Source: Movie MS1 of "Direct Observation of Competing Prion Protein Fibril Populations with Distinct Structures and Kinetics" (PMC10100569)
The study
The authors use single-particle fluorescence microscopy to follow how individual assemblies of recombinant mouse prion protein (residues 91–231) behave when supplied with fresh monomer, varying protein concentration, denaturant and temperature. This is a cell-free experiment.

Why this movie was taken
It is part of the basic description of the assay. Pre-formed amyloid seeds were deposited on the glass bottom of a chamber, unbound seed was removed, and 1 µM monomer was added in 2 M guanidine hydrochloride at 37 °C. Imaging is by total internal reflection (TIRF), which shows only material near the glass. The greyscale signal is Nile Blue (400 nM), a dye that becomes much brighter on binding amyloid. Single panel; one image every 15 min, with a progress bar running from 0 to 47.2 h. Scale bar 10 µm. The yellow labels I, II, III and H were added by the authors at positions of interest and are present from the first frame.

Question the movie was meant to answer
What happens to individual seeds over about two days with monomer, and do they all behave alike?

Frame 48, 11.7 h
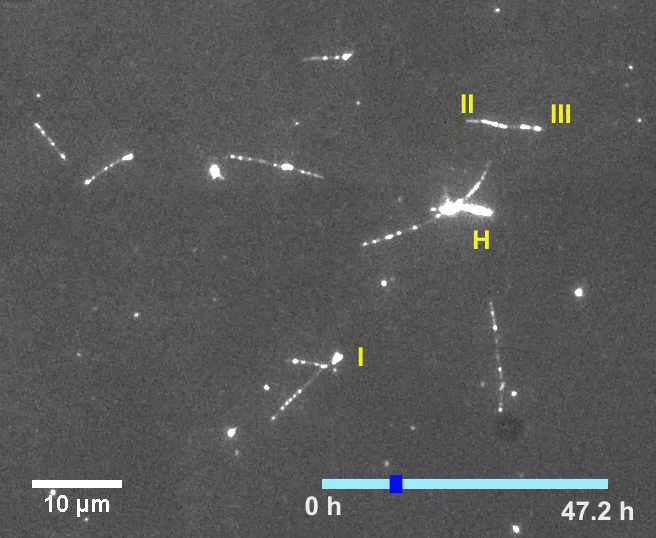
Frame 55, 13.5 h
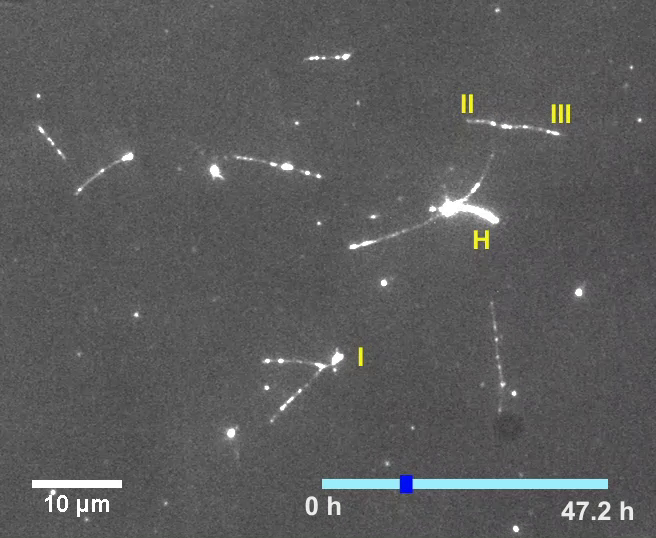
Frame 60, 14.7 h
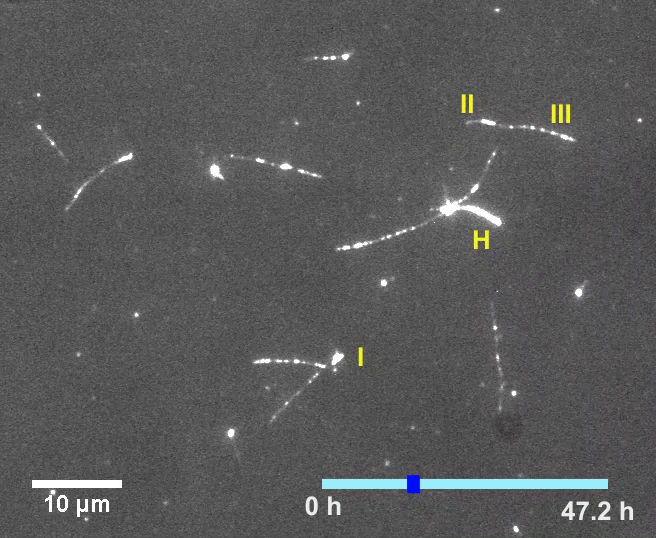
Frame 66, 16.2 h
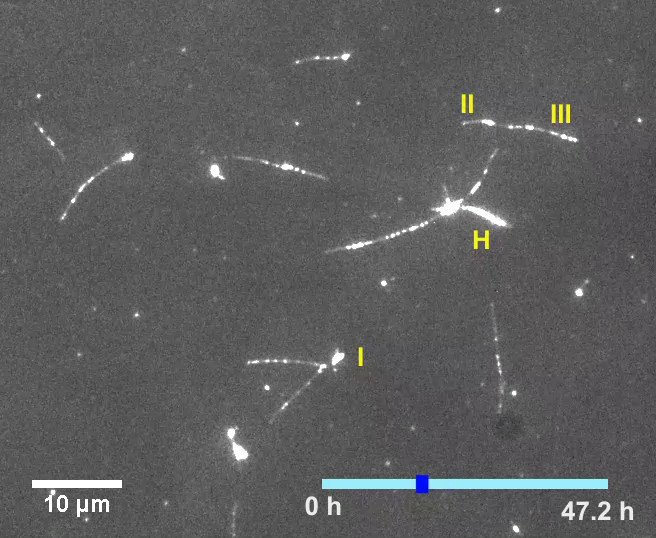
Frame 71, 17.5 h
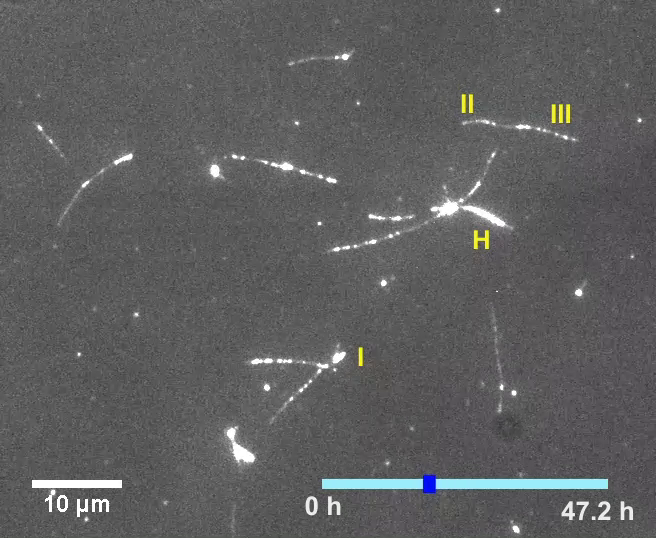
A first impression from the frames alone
A bright, thick assembly becomes thin and beaded from its base outward over about 30 h. Frames: soon after it appears (about 10.5 h) H's arm is thick and saturated along its length. By 16-22 h the part next to the core is slimmer while the tip stays thick. By 25.7 h the inner part is uneven, by 29.5 h it is a thin line separated from a very bright outer body, and by 40.7 h even the outer part is briefly thin with a bead. The assembly below I also has a bright distal club (16-25 h) and later a thin, beaded inner part. Inference: a transition may sweep along the arm, such as a bundle splaying or losing strands, a packing change, or progressive adhesion to the glass that alters dye binding. Closer contact alone should brighten a TIRF signal, so simple settling does not explain the dimming. Earlier notes treated this as isolated tilting or a possible break.

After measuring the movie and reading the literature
Bright prion fibril arms fade as they age
In two movies, three of four thick bright fibril arms lost brightness over many hours after each stretch appeared, roughly oldest part first in two of the three, as thin fibrils also did; one sudden swing of an arm's outer end adds to the effect, and the cause of the fading is untested.

What cannot be decided comes first: every stretch of fibril that gets older has also been lit more often, so this movie cannot separate light damage from structural change, and clipping hides how bright the H arm was at the start.

What is seen is real. The arm at H changes from a broad saturated rod to a thin, beaded, interrupted line; its base sixth goes from 8.9 px wide at 11.25 h to 0.3 px at 47.25 h without drift. All 22 bins of H and 13 of 16 of the assembly below I fell to half of their maximum. In the second movie a thick arc does the same, but a late rod, followed for about 10 h, hardly fades. So 3 of 4 thick arms fade.

The base-to-tip order is a loose trend, not a wave. Older, inner parts tend to fade earlier in clock time in H and in the arc, but the order is reversed below I. Patch edges stay put, and in H the stretch nearest the core outlasts its neighbour. The apparent break at 29.25 h is one 15-minute step in which the outer end swings sideways, with a faint thread still visible. Some changes reverse, in H and in the arc, which permanent strand loss would not produce.

Ordinary fibrils fade too: 6 of 6 fitted, with apparent time constants of 30-57 h, against 25 h for H and 17 h for the arc. Whether thick arms truly fade faster is weak: only the arc stands apart, and the ratios of late to early signal overlap. Ageing alone also does not fit H, where outer stretches fade at a younger age (rho -0.86), and late growth starts slightly dimmer than early growth.

The supplement identifies H as a helical fibril, and the paper says such fibrils are rare and detach from the glass. Its Figure 4E,F shows a helical fibril bright at the outer end and later faded, used to show a change of type. What is left as new is only the measurement of fading with segment age.

My reading is ordinary: gradual loss of dye signal with age or light, shared with thin fibrils, plus abrupt movement of loosely attached parts. The first reader's sweeping transition is not supported. The practical point is modest: measured brightness depends partly on how long a stretch has existed or been imaged.

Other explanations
1. Coil relaxing, lifting or resettling relative to the glass: 25% as main cause of the gradual fade, about 80% for the sudden steps. For: swing at 29.25 h in H; an MS2 stretch first seen dim (frame 87), thick and bright in 104-106 and 116-122, dim again at 123; the authors say helical fibrils detach from the glass. Against: the rest of the path stays in place while it fades. Height itself is untested.

2. Strand loss or bundle splaying in a travelling front (first reader): 8%. For: loose base-first trend in 2 of 3 arms; the authors see type I fibrils unsplice and show multistrand twisted fibrils. Against: fixed patch edges, opposite order below I, reversible dimming in 2 arms, no side strand seen leaving H. Strand number is untested.

3. Maturation or packing change of dye sites: 20%. Not separable from bleaching here.

4. Display effect alone: about 4%. Clipping gives the 'thick' look, but the MS2 arc still falls from 1526 (1-3 h of age) to 398 (20-30 h); its early values are partly clipped too (saturated fraction 0.59), which would understate the fall.

5. Drift, focus or dye depletion alone: about 3%.

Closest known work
Nearest, opened: PMC10100569 (source). Same fibrils; names H helical; Figure 4E,F shows the bright-edge, faded-body pattern. Left as new: only the measurement of fading against segment age, in thick and ordinary fibrils.
Opened (passages): PMC10884809, lysozyme fibrils, where thioflavin T signal and lifetime change during maturation. Same idea that dye signal depends on age and site accessibility; differs in protein, dye, bulk gel, and the signal rises.
Not opened, search openings only: PMC7067779 (prion protein fibril types differing in dye binding under one condition) and PMC9392779 (insulin aggregates imaged by dye binding and photobleaching).
Six searches returned no paper on age-dependent dimming of helical prion fibrils; that is a limited search, not proof of absence.

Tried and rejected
Drift and background: rejected as cause. Box sums as brightness controls: dominated by overlays and background, discarded; replaced by line traces. Clean travelling front: not supported. Helical pitch from beads: not resolved (CV 0.67 and 0.63 in thick arms, 0.42 and 0.47 in ordinary ones). Static spots as a bleaching standard: inconclusive; several detections were label edges or negative. Faster fading as a property of helical fibrils: narrowed to one arm. Scale: a check printed um with 0.195 um/px in error (about 0.11 is right); its times and bin order are unaffected.

